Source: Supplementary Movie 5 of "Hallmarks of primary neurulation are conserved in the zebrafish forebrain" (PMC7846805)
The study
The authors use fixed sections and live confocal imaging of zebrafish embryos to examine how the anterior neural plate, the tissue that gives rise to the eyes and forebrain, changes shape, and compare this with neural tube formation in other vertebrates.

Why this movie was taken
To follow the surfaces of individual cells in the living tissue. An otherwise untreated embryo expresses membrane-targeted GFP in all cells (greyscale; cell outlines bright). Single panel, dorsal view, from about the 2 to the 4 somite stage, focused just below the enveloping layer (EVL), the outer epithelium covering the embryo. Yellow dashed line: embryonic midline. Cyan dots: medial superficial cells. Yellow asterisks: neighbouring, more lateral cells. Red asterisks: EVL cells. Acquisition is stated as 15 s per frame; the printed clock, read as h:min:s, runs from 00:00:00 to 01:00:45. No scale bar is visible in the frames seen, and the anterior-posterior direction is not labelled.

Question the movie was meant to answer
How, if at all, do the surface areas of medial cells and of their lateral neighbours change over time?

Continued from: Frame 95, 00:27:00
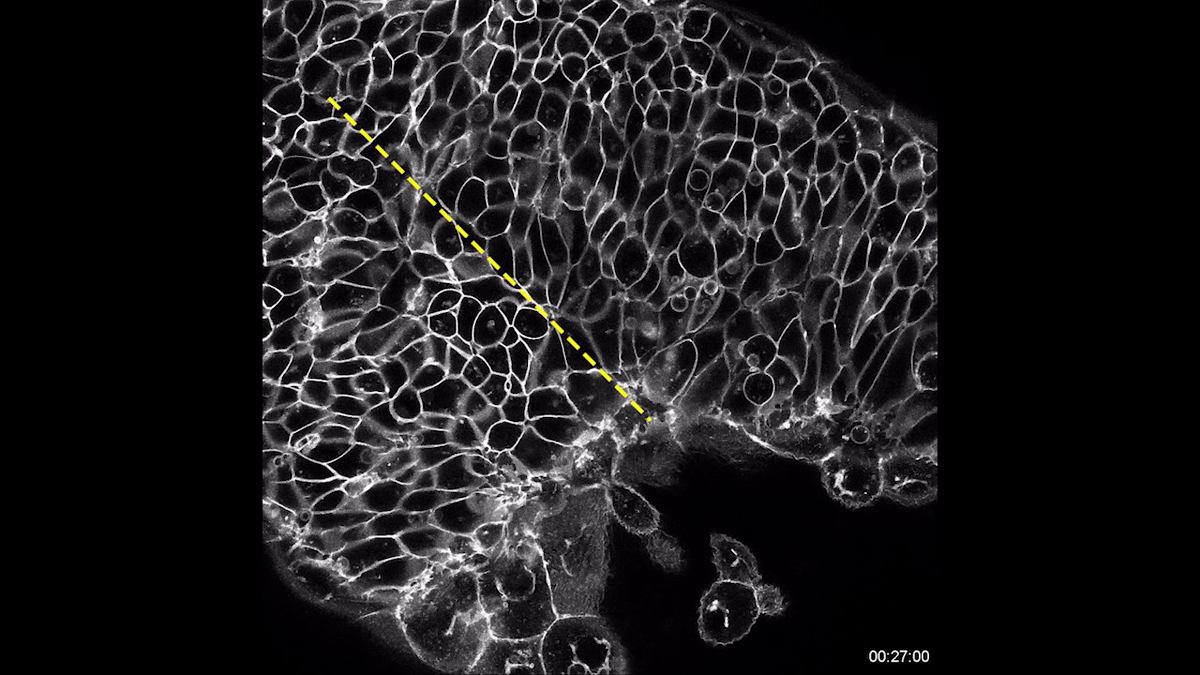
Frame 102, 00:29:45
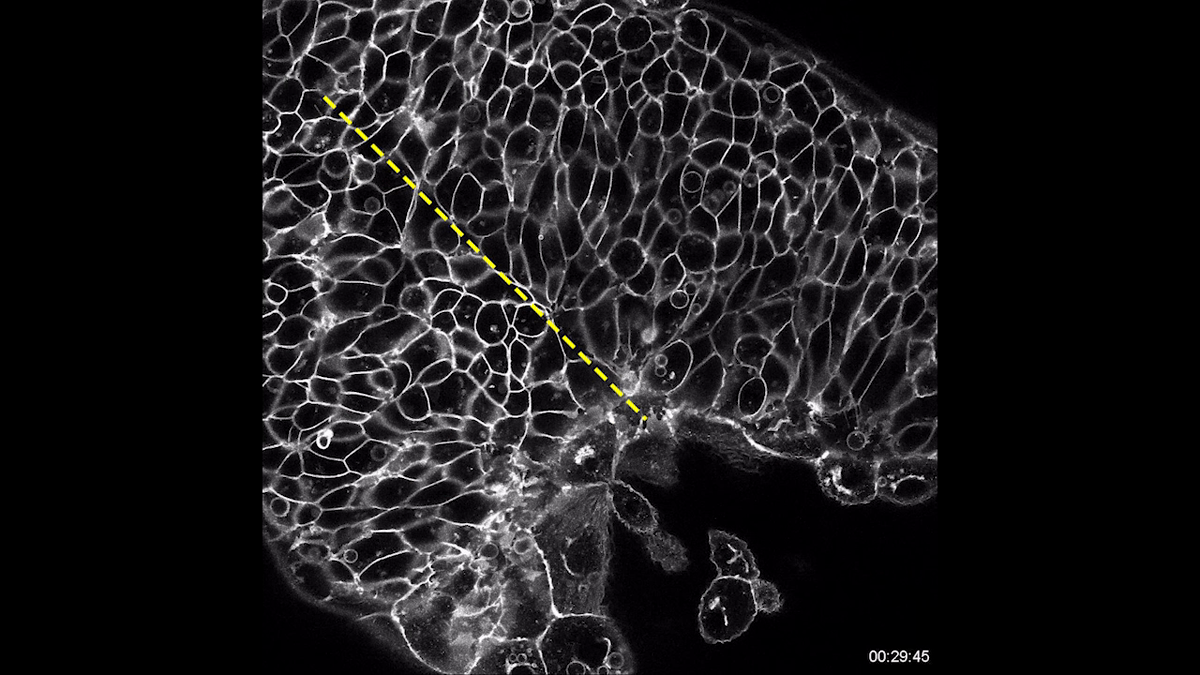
Convergence continues from both sides at much the same pace, with lateral cells coming about 5 percent closer to the midline while those beside it move less. Tissue between them must still be narrowing, rearranging or moving in depth. Part of that loss is visible: the two slimmer formerly starred cells are reduced to a thin triangle and a small wedge. The two large rounded cells on either side of them, the innermost starred cell and its unmarked lateral counterpart, become slightly less circular but stay broad. Adjacent cells are therefore reducing their surfaces at different times, as uneven constriction or crowding could produce.

Across the midline, the two daughters noted near the tissue edge lose their roundness, the lower becoming oval. They are probably lowering mitotic cortical tension and fitting back among their neighbours. The long-rounded cell on the formerly starred side turns angular beside its oval neighbour without dividing, so rounding alone did not mean mitosis there.

At the plate's edge, another large, probably EVL, cell loses its dark interior to textured membrane, so the plane now grazes more of this outer layer.

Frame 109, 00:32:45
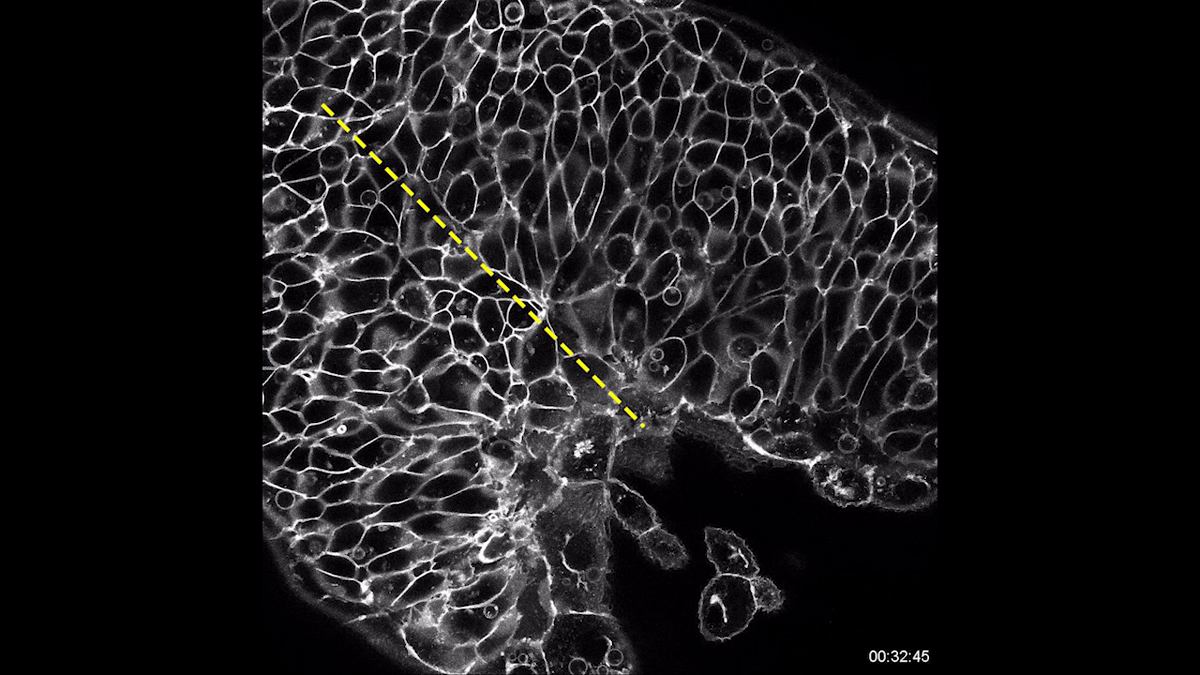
Crowding at the midline now touches the broad cells as well. On the formerly starred side, the cells already reduced to slivers stay thin, and the large unmarked cell lateral to them begins to narrow, by about a tenth in width. The innermost formerly starred cell remains nearly as broad, against a bright midline focus. Across the midline, several profiles taper toward the same focus, and one fans out from it with a hazy interior. Wedge-shaped cells with contracted apices would look like this, probably through actomyosin. However, outlines alter over a wide area after 32:00, so a shift in section depth may exaggerate it, and no cells are marked.

Lateral landmarks on both sides still edge a few percent closer to the focus. Near the tissue edge on the formerly starred side, textured EVL membrane gives way to open, elongated neural profiles, so the section there now passes beneath that layer. The long-rounded lateral cell stays single and becomes hazy, so it probably left the plane without dividing here.

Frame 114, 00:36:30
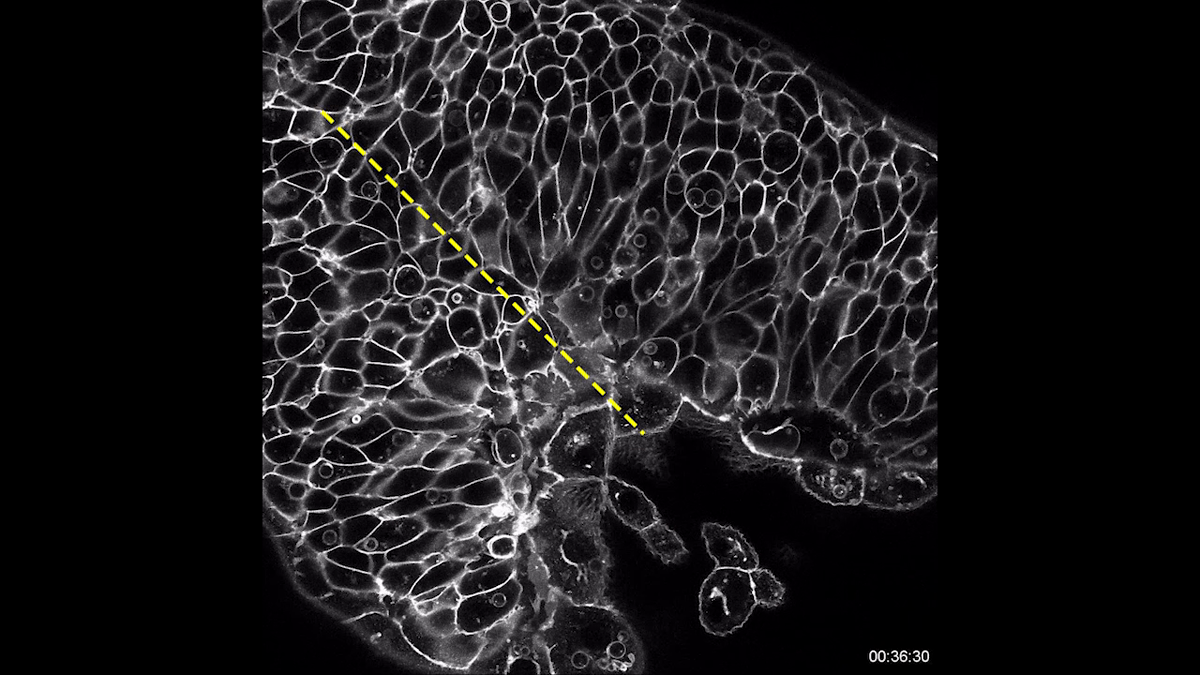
The broad cells beside the former medial cluster now lose surface steadily. The large unmarked cell on the formerly starred side narrows from a wide oval to a slim, partly hazy profile, roughly half its earlier width, and the innermost formerly starred cell also becomes clearly smaller against the midline focus. Lateral cells open up behind them, one as a rounded profile. Reduction is therefore spreading outward from the midline, as sequential constriction would produce. The haze means some of these cells may also be sinking as the surface folds.

The formerly starred half keeps converging, with its lateral tissue coming nearly a tenth closer to the focus, and the other half follows by about half as much. Across the midline, elongated cells still point toward that focus, and the hazy fan-shaped cell gradually loses profile width.

Mitotic rounding probably continues: across the midline, a polygonal cell becomes a large crisp circle by about 35:00, and another is round by 36:30, neither with a furrow. At the plate's edge, scalloped membrane patches and larger dark EVL interiors appear, so the plane now cuts differently through the outer layer.

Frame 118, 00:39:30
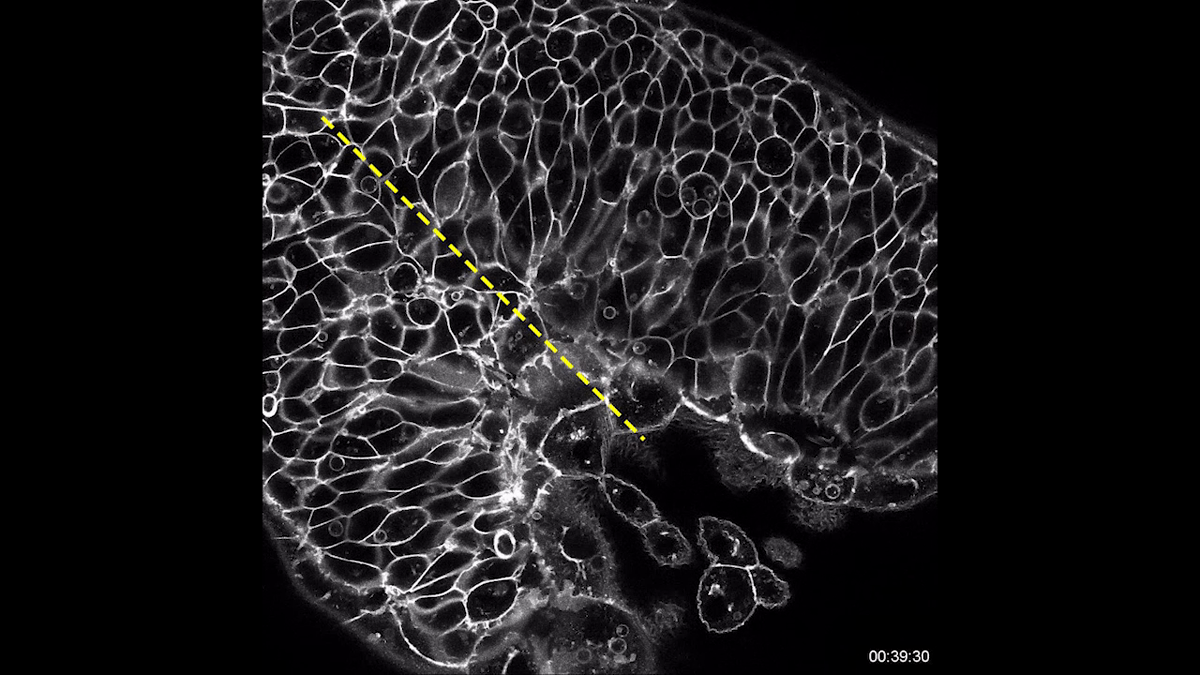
Surface loss beside the midline goes on, and convergence does not pause. The unmarked cell that had slimmed is only a small, hazy wedge by 39:30, and the innermost formerly starred cell shrinks further against a thickened knot of membrane at the focus. Another large profile on that side fills with membrane haze by about 38:00, while laterally placed cells stay open. Sequential apical constriction would explain these losses, but the haze shows that some cells are also being cut near their surfaces, so sinking as the tissue folds is an equally good account. Lateral cells on both sides come roughly 5 percent closer to the midline.

The nearby cell that had rounded becomes angular again without a furrow, so mitosis now looks unlikely there. Across the midline, the large crisp circle stays round for over four minutes, consistent with continuing mitosis.

Beyond the plate, new finely textured patches appear, probably EVL surfaces with microridges entering the section. Relative depth is therefore still shifting, and no medial cell is dotted to settle its contribution.

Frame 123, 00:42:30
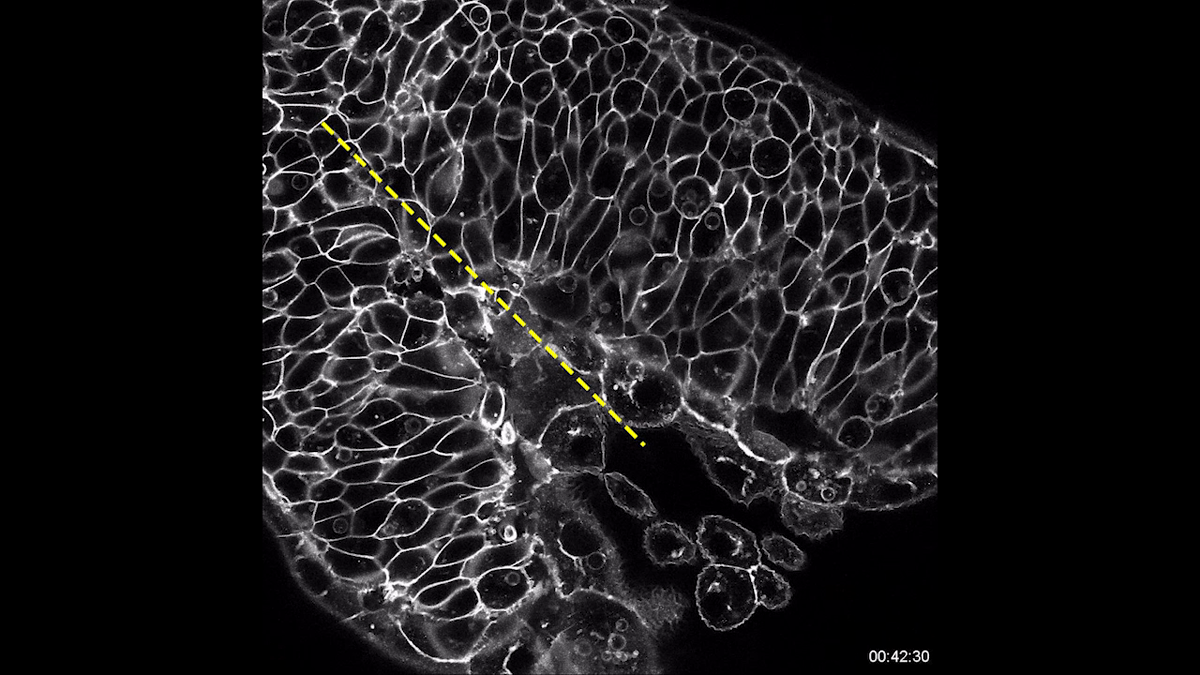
On the formerly starred side, the neural cells are forming a cleaner boundary at their medial ends, where a cleft now seems to separate them from the overlying EVL. The membrane tangle there thins from about 41:00, and by 42:30 a narrow dark strip follows the ends of the elongated cells. The strip could be fluid-filled space between the layers, or a deeper section through a curved surface; an EVL cell interior would also look dark. At this boundary a rounded cell becomes a bright oval and a second small bright profile appears below it, perhaps cells loosely held between the layers.

The hazy wedge-shaped cell keeps a broad medial end while its elongated neighbour tapers, which weakens my suggestion that the wedge was contracting. Near the midline, one round profile becomes ragged with small vesicles, possibly blebbing, and another turns angular without dividing.

Both halves keep converging, by roughly 4 to 6 percent, somewhat faster on the cleft side. Across the midline the crisp circle stays round without a furrow, consistent with prolonged mitosis. No medial cell is dotted, so medial surface area cannot be followed in marked cells here.

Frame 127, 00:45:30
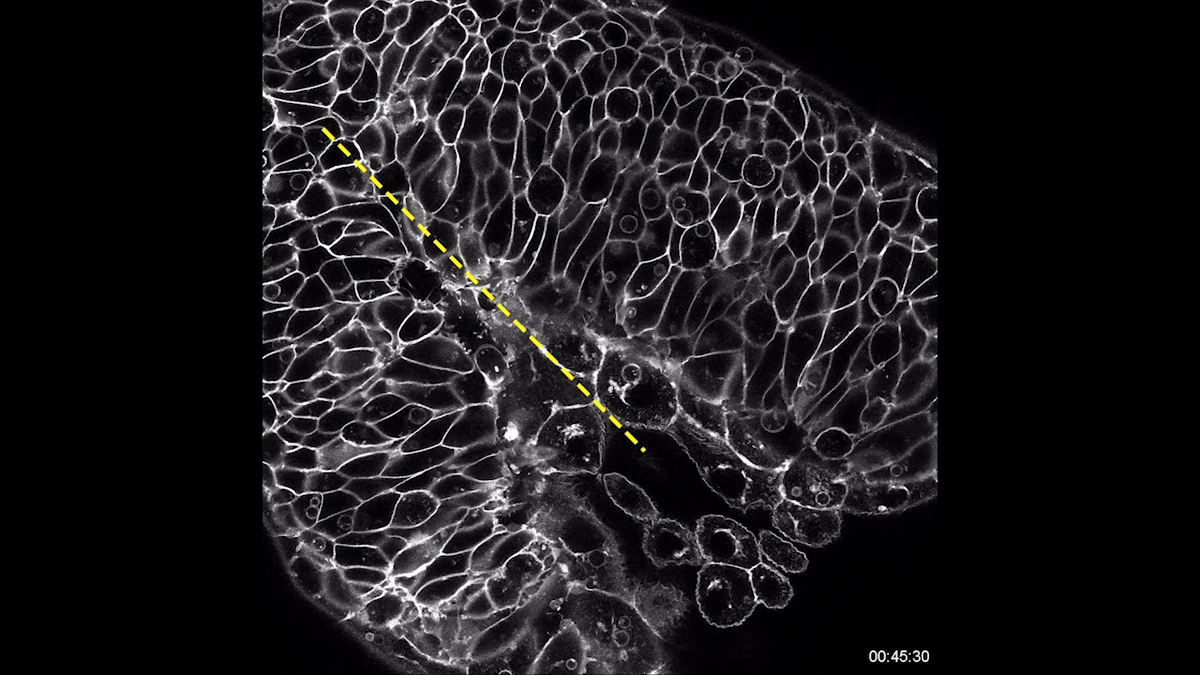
A loose cell moves along the cleft between the neural boundary and the EVL, led by a bleb. The bright oval cell's membrane gathers at its rear by 44:00 while a thin-walled bleb swells ahead, and at 44:45 several nested arcs line its front. By 45:30 the whole cell, recognisable by a dense granule inside it, has advanced about one body length, leaving only a short bright tail. Rear contraction probably pushed cytoplasm into a bleb that expanded in steps. In zebrafish embryos, high contractility can switch progenitor cells into fast bleb-driven motility (PMC4328143), but a dying cell squeezed along the cleft can also bleb.

Convergence continues on both sides, by about 5 to 7 percent. Elongated neural cells still point toward the midline, and the hazy wedge-shaped cell keeps a broad medial end, so there is no clear constriction here.

Across the midline, far from it, a cell that had been round since 36:30 is indented at 44:45 and forms two profiles by 45:30, so it has divided. The other large crisp circle, which contains vesicles, becomes smaller and less regular without a furrow and need not be mitotic.

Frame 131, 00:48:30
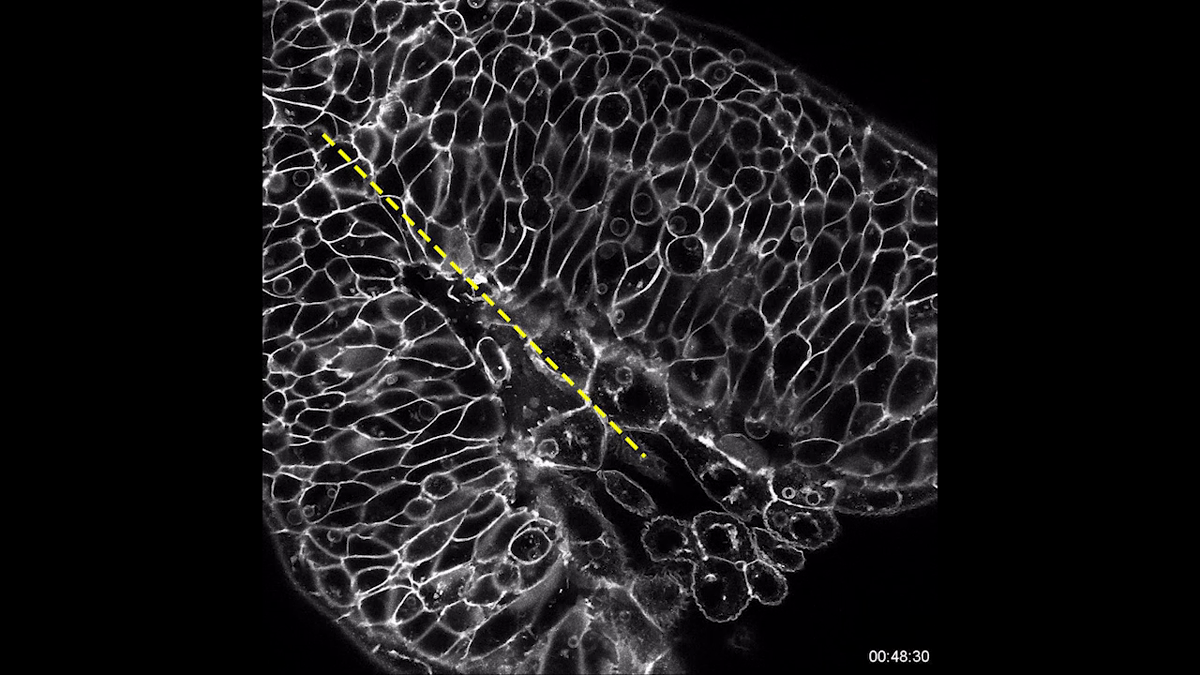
Cells divide on both sides of the plate while convergence continues. On the formerly starred side, a large oval cell stays single until 47:00, is split into two rounded profiles by 47:45 and remains so, probably through closure of a contractile ring. Across the midline, an oval cell pinches into two lobes within the last 45 s; separation is not yet shown. Recognisable lateral cells on both sides come roughly 5 to 10 percent closer to the midline.

In the cleft, the bright oval cell regains an evenly bright, narrower contour, as if membrane and cortex have re-formed around its bleb. It hardly moves now, so its earlier displacement was a single burst rather than steady migration. The dark strip beside the neural boundary becomes more continuous along the midline, consistent with a real space between layers, although a changing EVL section suggests some depth shift. The neural cells facing it keep open medial ends, without clear constriction. No medial cell is dotted, so medial area cannot be followed in marked cells.

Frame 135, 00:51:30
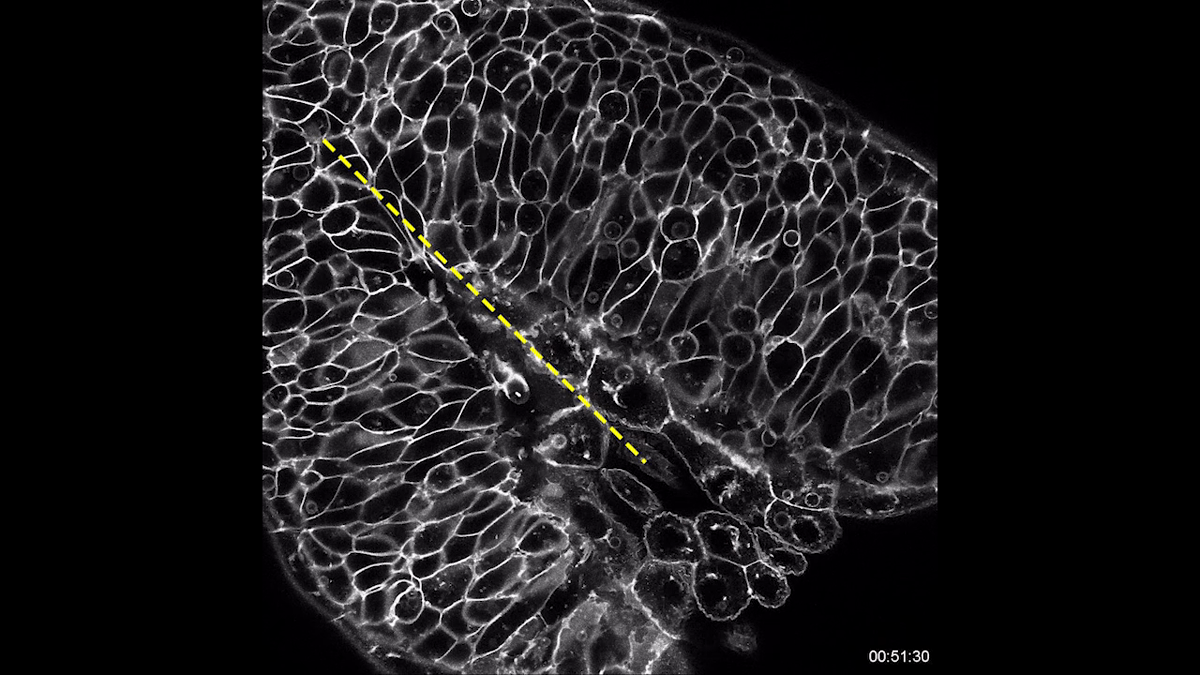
The bright cell in the cleft blebs again but reverses direction. From 49:15 its bright membrane narrows inside a fainter outer contour. A small bulge appears at the end that had been its rear at 50:45, and by 51:30 a rounded lobe lies there with bright membrane gathered behind it. Its internal granule moves roughly two thirds of the cell's length back the way the cell had come. Rear contraction probably drives cytoplasm into each bleb, but a reversal argues against guided migration along the cleft. Random bleb-driven motion, passive squeezing between the layers, or dying-cell blebbing would all fit.

Both halves of the plate come a few percent closer to the midline. On the formerly starred side, the two rounded daughters persist; the upper becomes more angular and the lower fainter. Across the midline, the two-lobed cell now forms separate profiles, supporting completed cytokinesis. Neural cells facing the cleft keep open medial ends, and none is dotted, so medial constriction is not tested here.

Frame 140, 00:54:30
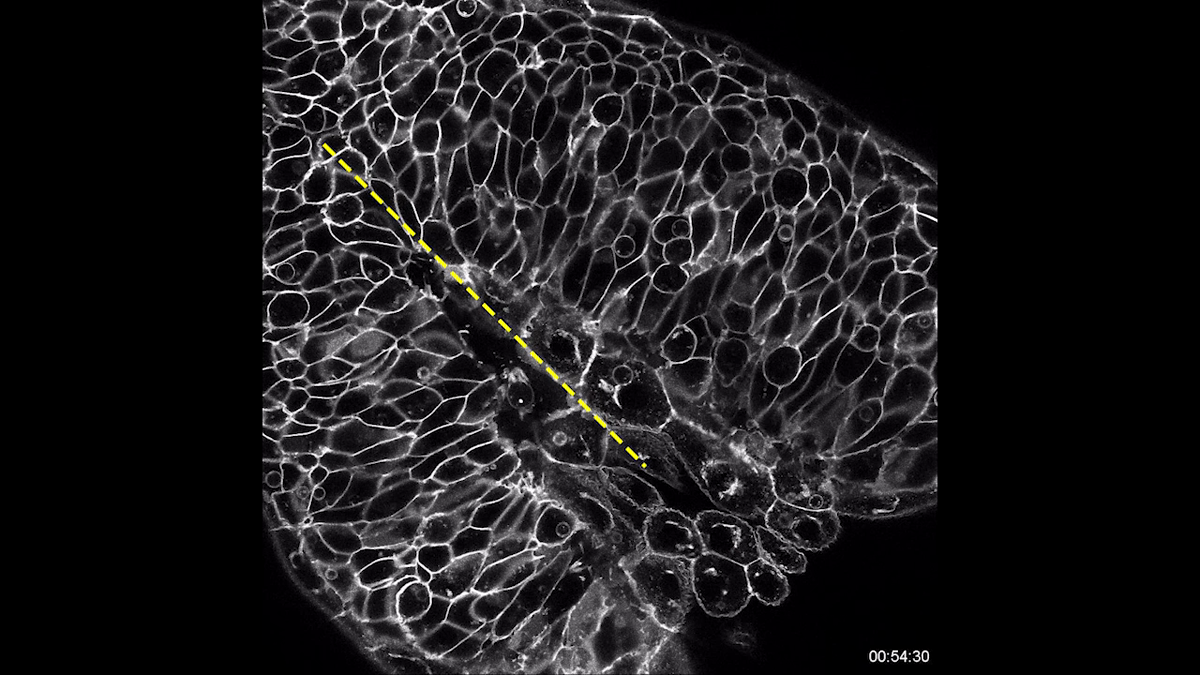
The bright cell in the cleft completes another bleb cycle with little further advance, so its movement is intermittent at best. Its rounded lobe stays ahead while bright membrane spreads into a broad rear cap by 52:15, then dims and shrinks. Rear membrane is probably being drawn into the expanding body, though rotation or depth could also dim it. A small projection at the front by 53:45 may be the next protrusion.

On the same side, farther along the boundary, several slender neural profiles now taper toward a ragged, bright membrane fringe. Contracting medial ends could produce this, but nearby hazy profiles give way to clear, elongated ones, so the section has also shifted. An adjacent cell becomes rounder and keeps a broad surface, arguing against uniform constriction. Medial constriction remains untested without dotted cells.

Landmarks on both sides converge only a few percent. Two lateral cells on the cleft side become crisp circles, probably entering mitosis.

